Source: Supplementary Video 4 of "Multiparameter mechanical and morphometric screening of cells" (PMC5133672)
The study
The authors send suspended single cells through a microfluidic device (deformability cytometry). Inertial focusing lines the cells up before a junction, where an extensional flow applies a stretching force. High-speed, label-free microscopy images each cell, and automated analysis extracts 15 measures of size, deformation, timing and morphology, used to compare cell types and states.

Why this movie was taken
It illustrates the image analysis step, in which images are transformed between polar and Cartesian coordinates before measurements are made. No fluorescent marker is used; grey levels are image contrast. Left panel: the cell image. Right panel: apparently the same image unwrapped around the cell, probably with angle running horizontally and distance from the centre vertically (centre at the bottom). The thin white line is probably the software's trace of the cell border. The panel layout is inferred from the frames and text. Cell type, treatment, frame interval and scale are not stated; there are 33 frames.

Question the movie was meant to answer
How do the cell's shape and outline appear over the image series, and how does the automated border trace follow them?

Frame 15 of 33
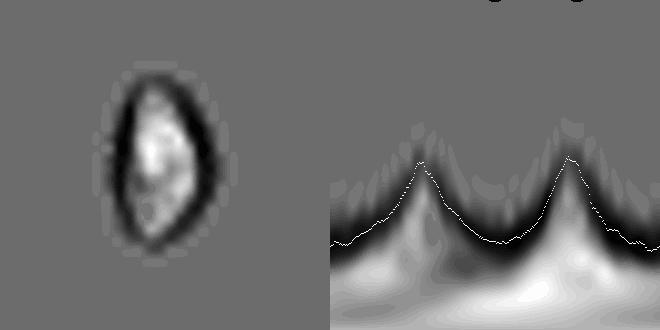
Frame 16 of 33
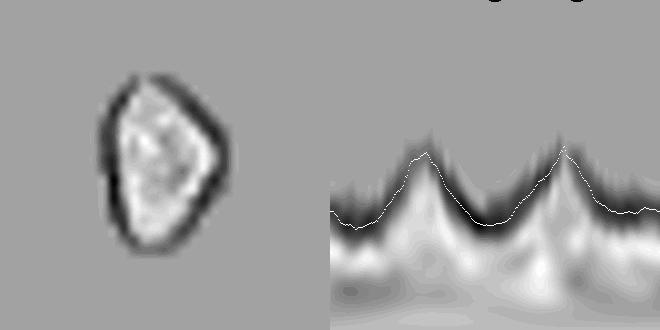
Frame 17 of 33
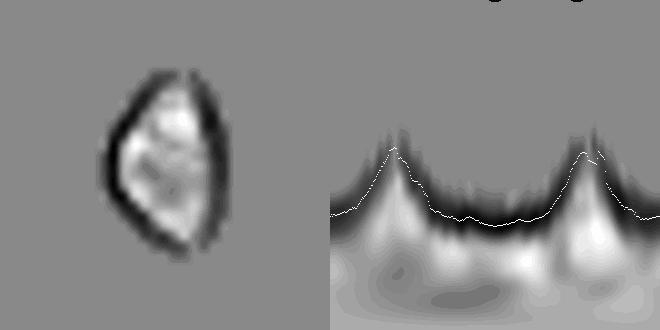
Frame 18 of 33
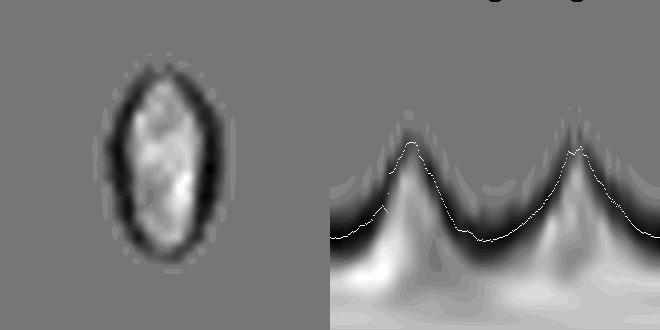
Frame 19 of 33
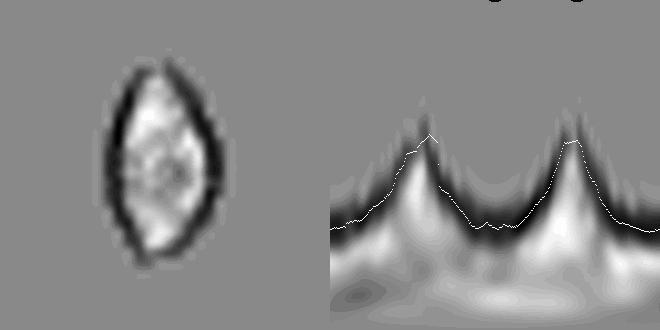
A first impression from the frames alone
The three-frame width pulse may be an aliased faster oscillation. Seen: slim phases come at about frames 15, 18, 21, 24-25, 28 and 31. Late on, the outline runs through a near-repeating trio: one flank bowed (26, 29), the other flank bowed (27, 30), then slim and more balanced (28, 31). By eye, crest spacing is about 0.53, 0.47 and 0.50 of a turn in 26-28 and 0.53, 0.46 and 0.48 in 29-31. Established: a cell swinging between two streams has two turning points per cycle, and a signal faster than half the frame rate folds to a lower apparent rate. Inference: if the asymmetry repeats every three frames and the cell is slimmest at both turning points, width should really pulse every 1.5 frames, which would alias to three. The notes' direct reading of a three-frame pulse would then be wrong, and width extremes would be undersampled.

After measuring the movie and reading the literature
Swinging cell may pulse faster than the camera
In the one cell of this movie, the slow three-frame thinning rhythm is probably a sampling illusion of a cell squeezed thin about twice per side-to-side swing, but tracked cells in the paper's other movies support the two-squeezes rule only in part.

The deciding test, faster filming, cannot be run here, and a substitute in the raw movies came out mixed. What follows is therefore a claim about one cell.

A cell arriving at the junction overshoots into the opposing jet and is pushed back: all 10 tracked windows in Videos 1 and 2 show a reversal. In Video 4 the first reader saw thinning every three frames and suspected a faster pulse. Width minima do fall at frames 15, 18, 21, 24-25, 28 and 31, and for frames 15-33 the rhythm beats shuffled data (p=0.003), though not from frame 11 on. The bowed-left, bowed-right, balanced trio is clear at 26-28 and weak at 29-31, and the crest spacings repeat only in part.

Lopsidedness runs at 0.348 cycles per frame and width at 0.308. A pulse twice per swing would run at 0.696 and fold to 0.304. The gap between the two rates is within the resolution of 19 frames, so I asked whether lopsidedness predicts held-out width. Error is 9.34 pixels with no pulse, 10.50 with one per swing and 4.55 with two. A second segmentation agrees (7.29, 8.09, 4.40; p=0.0004). Stricter thresholds do not, and were set aside because they broke the outline. Frames 12-15 double at the sampling limit, and frames 16-17 are both wide with opposite lopsidedness.

Video 4 is re-centred, so turning points are inferred from shape. In Video 2, slower cells can be followed. One is thinnest at successive left and right turns, and over five windows width averages 29.9 pixels right, 31.9 left and 34.8 near the midline (frames not independent). Width tends to fall away from the midline in 8 of 10 windows, significantly in one, and squared position fits better than signed position in 7 of 10. Yet the two-pulse harmonic wins in only 1 of 3 Video 2 cells and 0 of 4 Video 1 cells, where sampling makes the comparison ambiguous.

I put aliasing in this cell at about 70% and one true pulse per swing at about 18%. That jet drag does the squeezing is inference.

Figures 1-5 and the text read do not describe the swing; no supplementary document was available. The nearest opened paper, PMC10372015, already has damped swinging for rigid spheres and mentions swinging cells. What remains new is the doubled, undersampled width pulse, not found in six searches. Whether it biases the paper's deformability measures is untested.

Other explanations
(a) One true width pulse per swing, from a lopsided device or view: about 18%. For: both rhythms are near three frames; one-pulse fits beat two in 6 of 7 raw-movie cells; Video 1 cell f273-287 width follows signed x (rho 0.85), though at a three-frame period an alias looks the same. Against: in Video 4 it predicts held-out width worse than no pulse for f15-33 in two segmentations (for f18-32 in a check it is marginally better, 6.56 vs 6.64, against 5.26 for two); Video 2 cells are thin on both sides on average.
(b) Elastic ringing of width independent of position: about 6%. Against: width follows |asymmetry| (rho 0.53-0.64, p 0.021-0.007).
(c) Segmentation, focus or display scaling: about 6%. Broken masks do fake width changes, but ring-minimum width and an intact mask agree and the pulse is visible.
(d) Asymmetry itself aliased too (true 0.65): unlikely; the swing begins at about four frames (f12-16), and Video 1 cells track at 0.24-0.36 cycles/frame, with the same sampling limit.

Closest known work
Nearest: PMC10372015 (opened): simulation of a rigid sphere in a cross-slot at Re 120; damped trajectory oscillations for centred particles, and it notes that videos of Gossett 2012 show beads, droplets and cells oscillating. Same: the damped swing. Left as new: the shape pulse at twice the swing in one cell, and its undersampling; the paper calls for a study of deformable particles. 
PMC6445007 (opened by keyword): 21-parameter deformability cytometry with kinetics from frame-to-frame aspect ratio; no hit for oscillation, vibration or frame rate. 
PMC5133672 (source, opened): same data, swing and pulse not discussed in the text read. 
PMC9054269, PMC7281218, PMC13604120, PMC11278870 (search openings only): cell deformation and shape descriptors; no aliased width in the openings. Gossett 2012 was not found in the searches and not opened.

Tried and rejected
Mask thresholds 0.3-0.5 of ring depth: no doubling (permutation p 0.41-1.0), set aside because masks lost part of the ring (minor axis 36.6 px at f20); this exclusion was made after seeing the results. Periodogram from f11: not significant, large early swings and a changing rate. Chirped fit: f18-33 residual 696 none, 204 one pulse, 41 two, but many parameters. Harmonic fits in the raw movies, residual one/two pulses: Video 1 357/416, 35/36, 382/390, 27/35; Video 2 42/46, 33/13, 38/47: two pulses win in 1 of 7. In Video 1 a swing of three to four frames makes two pulses ambiguous or at the limit, so only the 3 Video 2 cells are a fair test, and there it is 1 of 3. Squared against signed position (median width): squared better in 7 of 10 windows (3 of 5 Video 1, 4 of 5 Video 2). Width against distance from mean position: negative in 8 of 10, p<0.05 in 1.

